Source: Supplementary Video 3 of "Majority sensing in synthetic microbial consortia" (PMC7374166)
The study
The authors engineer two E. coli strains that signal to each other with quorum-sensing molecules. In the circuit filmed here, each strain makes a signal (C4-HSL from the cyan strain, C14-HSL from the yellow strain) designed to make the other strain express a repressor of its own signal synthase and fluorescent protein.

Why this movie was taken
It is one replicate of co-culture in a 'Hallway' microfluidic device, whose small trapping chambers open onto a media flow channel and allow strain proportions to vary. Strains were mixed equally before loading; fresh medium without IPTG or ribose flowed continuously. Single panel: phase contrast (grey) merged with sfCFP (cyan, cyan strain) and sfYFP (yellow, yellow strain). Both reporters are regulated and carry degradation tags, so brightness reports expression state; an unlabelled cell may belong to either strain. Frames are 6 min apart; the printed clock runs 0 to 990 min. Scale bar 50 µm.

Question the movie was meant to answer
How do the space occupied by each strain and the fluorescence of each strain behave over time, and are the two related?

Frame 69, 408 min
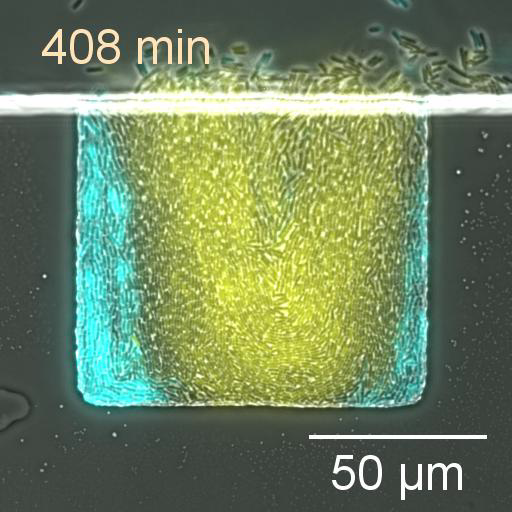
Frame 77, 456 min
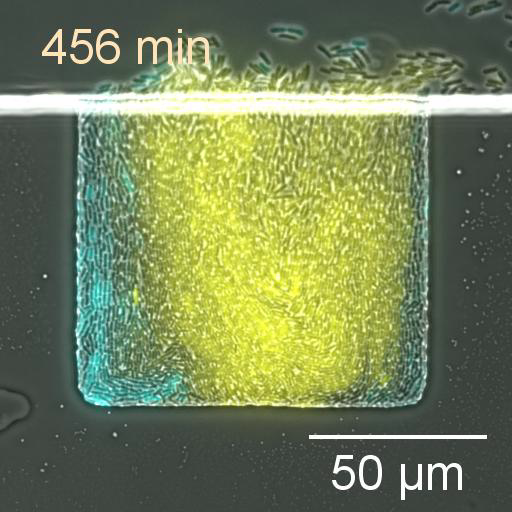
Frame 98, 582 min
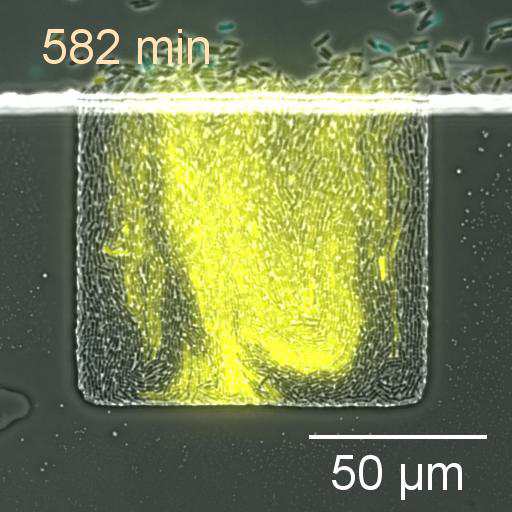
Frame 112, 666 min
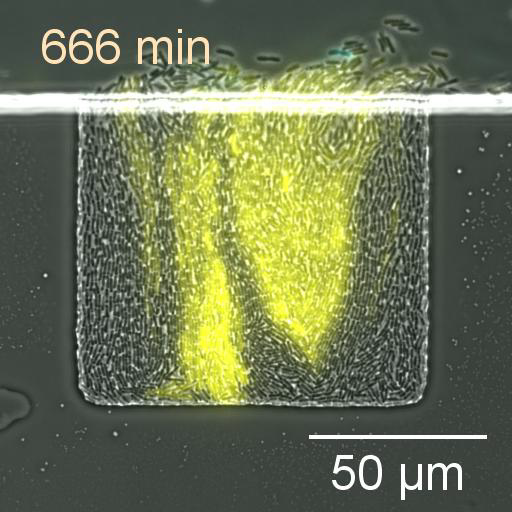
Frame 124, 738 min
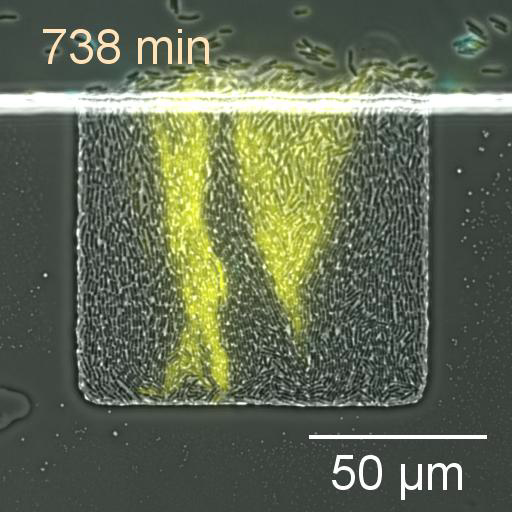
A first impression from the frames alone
Dark, probably silenced cyan lineages retake the trap hours before the circuit visibly reverses. Seen: non-fluorescent cells from both corners spread from about 516 min, undercut the sfYFP-expressing population and confine it to a narrow strip and a V-shaped mass. Only a very faint sfCFP trace appears, near 714-738 min. sfCFP later rises in much of this territory. Inference: the population change comes first and probably drives the reverse switch, rather than expression state driving occupancy. Lower expression cost in silenced cells, cost in the fully ON yellow strain, and back-wall position could each contribute.

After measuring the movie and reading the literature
Unlit bacteria retake trap before glow returns
In one of four growth chambers, bacteria that had stopped glowing spread from both back corners and pushed into a glowing rival strain's space about three hours before a cyan glow reappeared; why they began to spread is not settled, and the authors had already plotted the delay.

What cannot be tested comes first. No cell carries a permanent strain label, lateral growth of the two populations was not compared, and there is no synthase-free control. The cause of the takeover is therefore inferred.

What is seen, in one trap: the packed sheet grows toward a flow channel. By 504-528 min yellow covers 80% of it and the cyan corners fade to the detection floor. Dark cells then spread from both back corners, run under the yellow mass and split it into a strip and a V. Yellow falls to 49% by 696 min, while cyan leaves its floor only near 720 min. The deep band loses half its yellow about two hours before the mouth. Yellow brightness also drops 21% by 696 min, so expression weakens during the retreat.

On one border, 89 points, cell motion predicts -4.2 px per frame and the border moved -3.7. This favours displacement over cells turning off, but point-by-point agreement is weak (r=0.32), and other borders were not tested. At 5 of 5 depths dark cells moved outward no faster than yellow, within error. That test is weak, because a packed sheet moves together and the takeover is sideways.

Does being silenced drive the rebound? Silenced cyan shrank in 2 of 2 other traps where it stayed dark, and growth curves overlap by state. Yet here the spread began about when silencing finished, which leaves a small advantage possible. Does holding the back explain it? Only in part. Cyan held both corners for hours earlier without spreading, and the dark stripes in the other two traps touched the deep band and still shrank. I favour an instability of growth-driven flow, at about 60%.

The source contains the core. Supplementary Fig. 9, top left, plots cyan fraction rising from about 540 min with cyan fluorescence flat to about 750 min; the video description gives the same order; in review the authors name growth-pattern instability, not growth rate. Their shares rest on thresholds, a weakness a reviewer noted and this analysis shares. The nearest outside work I opened finds that lane invasions succeed almost only away from open ends.

What remains is the route of one takeover in 1 of 4 majority-wins movies opened. A constitutive marker with single-cell elongation would decide the cause.

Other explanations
(a) Silencing gives cyan an advantage, or full expression costs yellow: about 15%. For: the left territory was nearly stationary until it darkened, then spread. Against: silenced cyan shrank in 2 of 2 other traps; growth curves overlap; no outward-speed gain (low power).
(b) Expanding dark cells are largely repressed yellow: about 10%. For: yellow interior dims 21% by 696 min; dark cells carry no marker. Against: border shift resembles cell motion; dark territory is continuous with corners that were bright cyan; 82% of the trap is above the cyan threshold at 972 min. Likely contributes after about 770 min, when the last yellow strips fade in place.
(c) Display floor hides an earlier cyan rise: about 5%. The paper's own trace is also flat until about 750 min.
(d) Other or unresolved, including chance flow at the corners or a change in cell alignment: about 10%.

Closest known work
Nearest is the source, PMC7374166 (opened): same movie, lag plotted, cause offered. Left as new: only the route of takeover in one trap (corners, undercut, split, back before mouth). PMC13674858 (passages opened): in simulated two-strain channels, lane invasions succeed almost only away from open ends, then sweep outward; differs in having two open ends and no circuit. PMC10718426 (passages opened): neutral tug-of-war in open channels; cites a one-ended geometry where the closed-end founder wins. PMC8489724 (passages opened): cell length controls takeover; open-walled lattice. Alnahhas 2019, PMC6754295 and Karamched 2019, PMC6936756 could not be opened; the first is the authors' own precedent and may show the same route.

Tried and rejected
A one-parameter stretch fit gave about 0.01 per frame for both dark and yellow, but in strips 3-17 µm from the wall, where pattern correlation stays 0.42-0.53 even 20 frames apart; not used as a growth rate. Back-wall row shares rejected for blur. Cyan area is not strain area, since repressed cyan is dark. The rise of yellow area at 430-504 min partly reflects fading cyan bloom. A contrast I first drew, that survivors in Videos 1 and 5 lie only along a side wall, is withdrawn: they also occupied part of the deep band. My claim that both minority-wins movies lose yellow from the back first is also narrowed: by eye it fits Video 6, while Video 2 keeps a thin wall layer reaching the back corner.

